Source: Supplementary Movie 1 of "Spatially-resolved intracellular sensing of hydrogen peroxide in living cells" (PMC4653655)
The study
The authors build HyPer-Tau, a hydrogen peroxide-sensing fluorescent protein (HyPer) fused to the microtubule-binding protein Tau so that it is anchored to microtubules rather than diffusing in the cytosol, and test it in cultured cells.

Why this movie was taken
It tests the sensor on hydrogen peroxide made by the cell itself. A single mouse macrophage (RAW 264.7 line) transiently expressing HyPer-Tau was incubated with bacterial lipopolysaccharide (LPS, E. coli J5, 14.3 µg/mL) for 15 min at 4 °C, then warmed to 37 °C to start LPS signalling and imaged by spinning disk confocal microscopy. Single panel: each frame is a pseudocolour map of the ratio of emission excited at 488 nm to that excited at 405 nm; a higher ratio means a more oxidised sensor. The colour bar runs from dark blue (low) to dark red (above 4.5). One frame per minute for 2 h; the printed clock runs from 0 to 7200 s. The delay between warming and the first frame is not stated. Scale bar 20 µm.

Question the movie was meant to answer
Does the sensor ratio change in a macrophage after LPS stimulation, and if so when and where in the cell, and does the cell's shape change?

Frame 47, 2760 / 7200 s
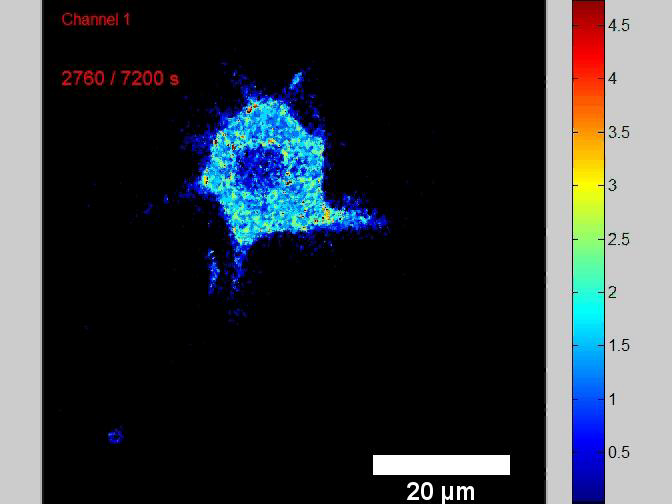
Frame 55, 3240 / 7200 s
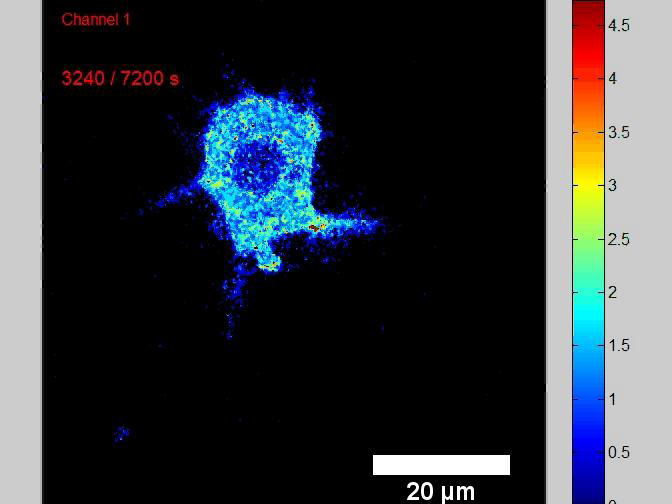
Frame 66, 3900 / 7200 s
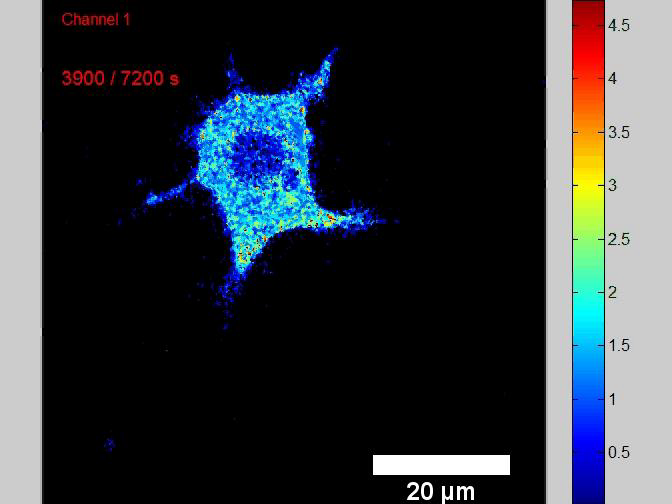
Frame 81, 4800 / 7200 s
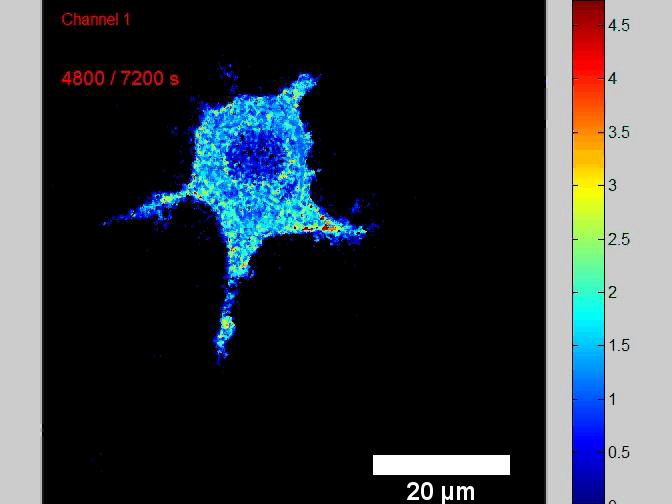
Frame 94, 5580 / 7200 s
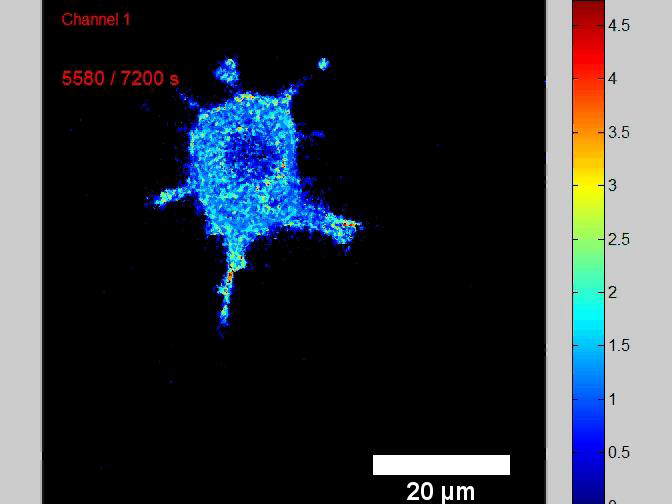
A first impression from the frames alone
High-ratio patches flicker for minutes at the same two corners. Seen: clusters above 3 recur at these two corners in most frames from about 1980 s, fading and returning within minutes. Extensions beyond the nucleus form and collapse while staying mostly at 0.5-2. Known: NADPH oxidases can make peroxide at membranes, thiol systems reverse HyPer, and HyPer also responds to pH. Inference: each corner may hold a lasting peroxide source, or a zone of weak thiol reduction, driven in bursts. The alternatives are local alkalinity, a weak 405 nm signal in thin cytoplasm that inflates the ratio, or movement between the two excitations. The background asks where the ratio changes but does not predict fixed corner sites.

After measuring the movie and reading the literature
One corner stays high; its flicker resembles noise
In one LPS-treated macrophage, a corner where a process leaves the cell keeps a raised peroxide-sensor ratio for about 85 minutes, and a second corner does so less firmly, as the authors' figure already shows, while the minute-to-minute flicker there cannot be told from noise.

Four things this claim needs cannot be tested: there are no raw channels, no peroxide-insensitive sensor, no oxidase block and no second movie. What follows is one cell with two corners.

As this LPS-treated macrophage spreads, two corners become the bases of long processes. The first reader saw high sensor ratios flicker there and suggested lasting peroxide sources driven in bursts.

The place is right. In frames 34-119 the brightest smoothed spot lies at one of these corners in 83 of 86 frames. With discs placed from neighbouring frames, the corners average 1.98 and 1.79 against 1.40-1.65 at six control sites. But they are not equal. The right-hand corner exceeds every control in 18 of 18 five-minute bins and 68 of 86 frames; the lower corner in only 12 of 18 and 48 of 86.

The flicker is where the reading weakens. Temporal variation is larger at the corners, but pixel noise is larger in proportion: their quotient is 0.26 at both corners and 0.24-0.28 elsewhere. After slow trends are removed, the right-hand corner has no memory from one minute to the next (-0.02). The lower one has some (0.21, p=0.004), but so do four of six control sites. The test would usually have found eight 3-minute bursts of +0.5; it would miss small, rare or one-minute bursts at the right-hand corner. Against a pure-noise reading stand two peaks there, at frames 88 and 93 (z=3.2), and marginal persistence (p=0.037 and 0.049, uncorrected). Recurrent bursts are therefore not shown, and occasional ones not excluded.

The cause of the steady elevation is open. Weak 405 nm signal alone does not fit simply, because the nucleus is noisy yet low. A ratio that falls where sensor is sparse would explain nucleus and extensions, and false gradients of either sign in thin regions are documented (PMC8418531). Local pH is untested. The no-LPS cell lacks patches but also lacks processes (Fig. S4), so shape and stimulus are confounded.

The paper already makes the spatial point: its text describes localised peroxide at filopodia, and Fig. 3 shows these two corners red at 3780, 5220 and 6120 s. It gives no time course for them. Real one-to-two-minute flashes at moving edges are known in DUOX2-expressing epithelial cells, with a proper control (PMC12297405). What this check adds is mainly negative: in this cell, the flicker does not rise above noise.

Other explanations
Rivals 1 and 3-6 concern the steady elevation; 2 concerns the flicker.
1. Lasting local peroxide or weak reduction (the authors read peroxide). For: raised ratio at process bases; the no-LPS cell shows no patch (Fig. S4). Against or missing: that cell stays round, so shape is confounded; no SypHer, dead sensor or oxidase inhibition. About 35%.
2. Genuine minute-scale bursts. For: E peaks at frames 87-89 and 93. Against: noise scaling; no corner-specific memory; frequent 3-min bursts of +0.5 would usually be detected. Small or rare ones are not excluded. About 10%.
3. Weak 405 nm signal inflating the ratio in thin cytoplasm. For: high relative noise at E. Against: nucleus ratio is low (0.53) despite CV 0.78, and extensions are blue. About 20%.
4. Ratio tracking sensor density over a 405 nm background. For: nucleus and extensions are low; resting HeLa pseudocolour images outline fibre-like bundles (Figs 2 and 4), and the sensor marks microtubules (Fig. 1). Against: corner noise is not lower, as denser sensor would predict. About 20%.
5. Movement between the two excitations. Against: edge ratios by direction span only 1.48-1.55 away from the lower corners; corner ratio does not follow mask change (r -0.13 to -0.03). Fine local motion not excluded. About 10%.
6. Local alkalinity. HyPer-3 pH sensitivity seen in an abstract only; untested. About 15%.

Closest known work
PMC4653655 (opened; source paper), nearest: same cell and patches, read as localised peroxide at filopodia. What is left as new is only the time analysis, and it is mainly negative.
PMC12297405 (opened at passages): HyPer7-MEM in DUOX2-expressing lung epithelial cells shows 1-2 min H2O2 flashes at extending lamellipodia and more sustained signal at the trailing edge, with a SypHer7 control. Same idea; different cell, oxidase, sensor and control.
PMC8418531 (opened at passages): background and noise errors create false ratio gradients, up or down, in thin edges.
PMC3562318 (opened at passages): Nox2 needed for macrophage chemotaxis to CSF-1; the passages read show no local sensor imaging.
PMC3024970 (opened at passages): HyPer in compartments; no process patches in the passages read.

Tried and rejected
A shuffled-residual simulation of counts above 3 overshot the observed mean (80.7 against 34.1 at E; 71.0 against 26.2 at S): invalid, not used. Global channel shift: no clear edge dipole away from the lower corners. Common focus drift driving both corners: not supported, E and S uncorrelated. Hot-pixel bias: medians agree. Repeated frames: none. Mask change as driver: r -0.13 to -0.03. Half-width: r 0.10 (E), -0.23 (S); window area: 0.41 (E), -0.17 (S), so area may contribute at E. My earlier wording that both corners are equally steady, and that S has no memory, was too strong and is withdrawn.

